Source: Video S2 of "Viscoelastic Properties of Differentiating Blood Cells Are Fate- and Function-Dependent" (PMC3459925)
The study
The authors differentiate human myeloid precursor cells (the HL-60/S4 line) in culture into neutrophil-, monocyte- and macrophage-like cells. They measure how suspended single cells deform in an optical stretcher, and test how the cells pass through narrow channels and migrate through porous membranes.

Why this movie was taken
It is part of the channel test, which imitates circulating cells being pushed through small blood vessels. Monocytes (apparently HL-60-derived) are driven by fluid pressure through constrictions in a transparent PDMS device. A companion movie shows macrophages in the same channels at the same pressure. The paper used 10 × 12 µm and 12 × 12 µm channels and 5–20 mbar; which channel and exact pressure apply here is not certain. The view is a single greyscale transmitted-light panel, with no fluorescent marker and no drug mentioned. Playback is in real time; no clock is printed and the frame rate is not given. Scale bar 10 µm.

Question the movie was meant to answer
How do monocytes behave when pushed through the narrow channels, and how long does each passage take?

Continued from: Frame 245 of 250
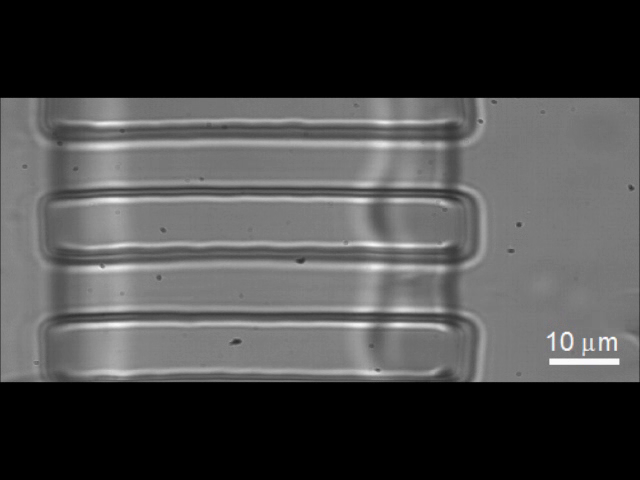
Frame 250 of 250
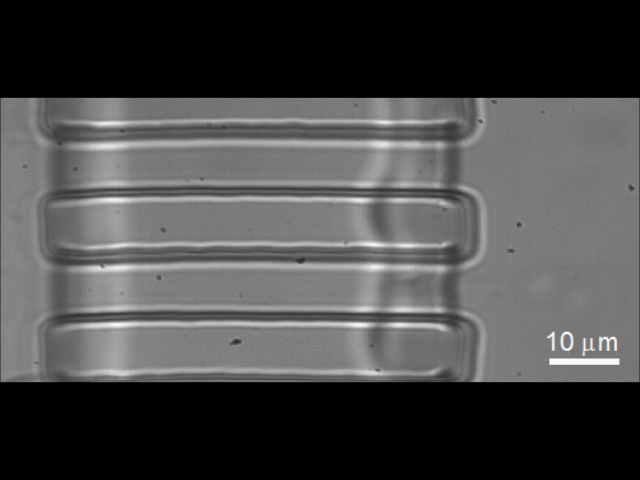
The monocyte that entered the lower lane at 244 has finished its run by about 246, again without a stall: the lane's walls are crisp along most of their length, and only a faint trace remains at the outlet end. Mouth and lane together took about two to three frames. The body near the scale bar at 245 has also advanced: at 246 it is a blurred patch several micrometres wide in front of the lower mouth, and at 247 it is gone. It probably entered between frames, though no lane trace confirms this. The next lane passes a cell at 246–247, and the lanes end the movie unblocked.

Together, these monocytes yield at the mouth within about one to three frames, probably as cortex and nucleus deform passively, and then travel with the fluid; the fastest cross a whole lane in a single exposure. The unknown frame rate prevents conversion to seconds, and rounding up after exit was never resolved. The outlet-side rim remains, probably a retained body.

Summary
Fluid pressure pushes suspended monocytes from the scale-bar-side reservoir into lanes about 7–9 µm between their walls. Other work ties slow leukocyte entry to actin-dependent stiffening [PMC4711060], and models of HL-60 cells indicate that the nucleus limits deformation [PMC10366299].

Probable passages occur from frame 10 onward, about 30 in the two visible lanes by the end. Most are smears that soften both walls of one lane, often for a single frame. Frames 23–24 and 79–80 already show the direction, inlet end first and outlet end next. Slower cells become clearer later, at the mouths at 175, 182, 187, 205, 238 and 244. The best resolved, 13 µm across, was held at the lower mouth for 233–235, its rear shrinking as it was drawn in. It then ran about 20 µm per frame and reached the outlet at 238. No visible lane stayed blocked.

This fits passive yielding at the mouth followed by rapid transport. Cortex and nucleus were not resolved, so their separate roles are inferred. Recovery of shape after exit was not seen.

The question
The movie answers most of it. Monocytes deform at the mouth and pass quickly, without lodging in the visible lanes. The fastest cross a whole lane, about 60 µm, within one frame; cells with a visible mouth stage take about two to four frames in mouth and lane together, and the slowest took six, three of them entering. The frame rate is unknown. If it were about 25 per second, a common video rate, these would be roughly 0.04–0.24 s, but that is an assumption. The count includes faint traces, and faster cells may have been missed.

In the companion movie one macrophage is held at a mouth for about 14 frames before slipping through, and another still straddles a mouth after more than 110 frames. If the frame intervals match, macrophages enter far more slowly; their larger visible size could contribute as well as stiffness.

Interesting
1. A yielding obstruction may sit at the outlet of the next lane, mostly out of view. A rim appears there at 27–28, just after a cell has crossed that lane, and advances about 0.8 µm by 250. Later cells linger at that exit for up to six frames (123–125, 169–174, 195–197), and the rim draws back as they leave. It could be a retained, perhaps adherent, monocyte. Confidence: high that it moves, moderate that it slows exit, low that it is a cell. Test: a wider view with a membrane dye.

2. Entry time varies between cells in the same lanes. The 233 cell needed three frames at the mouth, while the similarly wide 238 cell needed about one. Stiffness, size or nuclear position could explain it. Confidence: moderate that it varies, low for the cause. Test: high-speed imaging with nuclear dye, measuring each cell's diameter, with and without actin disruption.

3. Arrivals become more frequent and passages slower late on. Roughly 6 passages fall in frames 1–90, 10 in 91–170 and 15 in 171–250, and most multi-frame passages come after 174. A falling driving pressure could slow the cells, and a denser or larger-celled part of the suspension could supply more of them; chance is also possible. Confidence: moderate for the trend, low for the cause. Test: record pressure and every arrival at a high frame rate, with tracer beads to report flow speed.

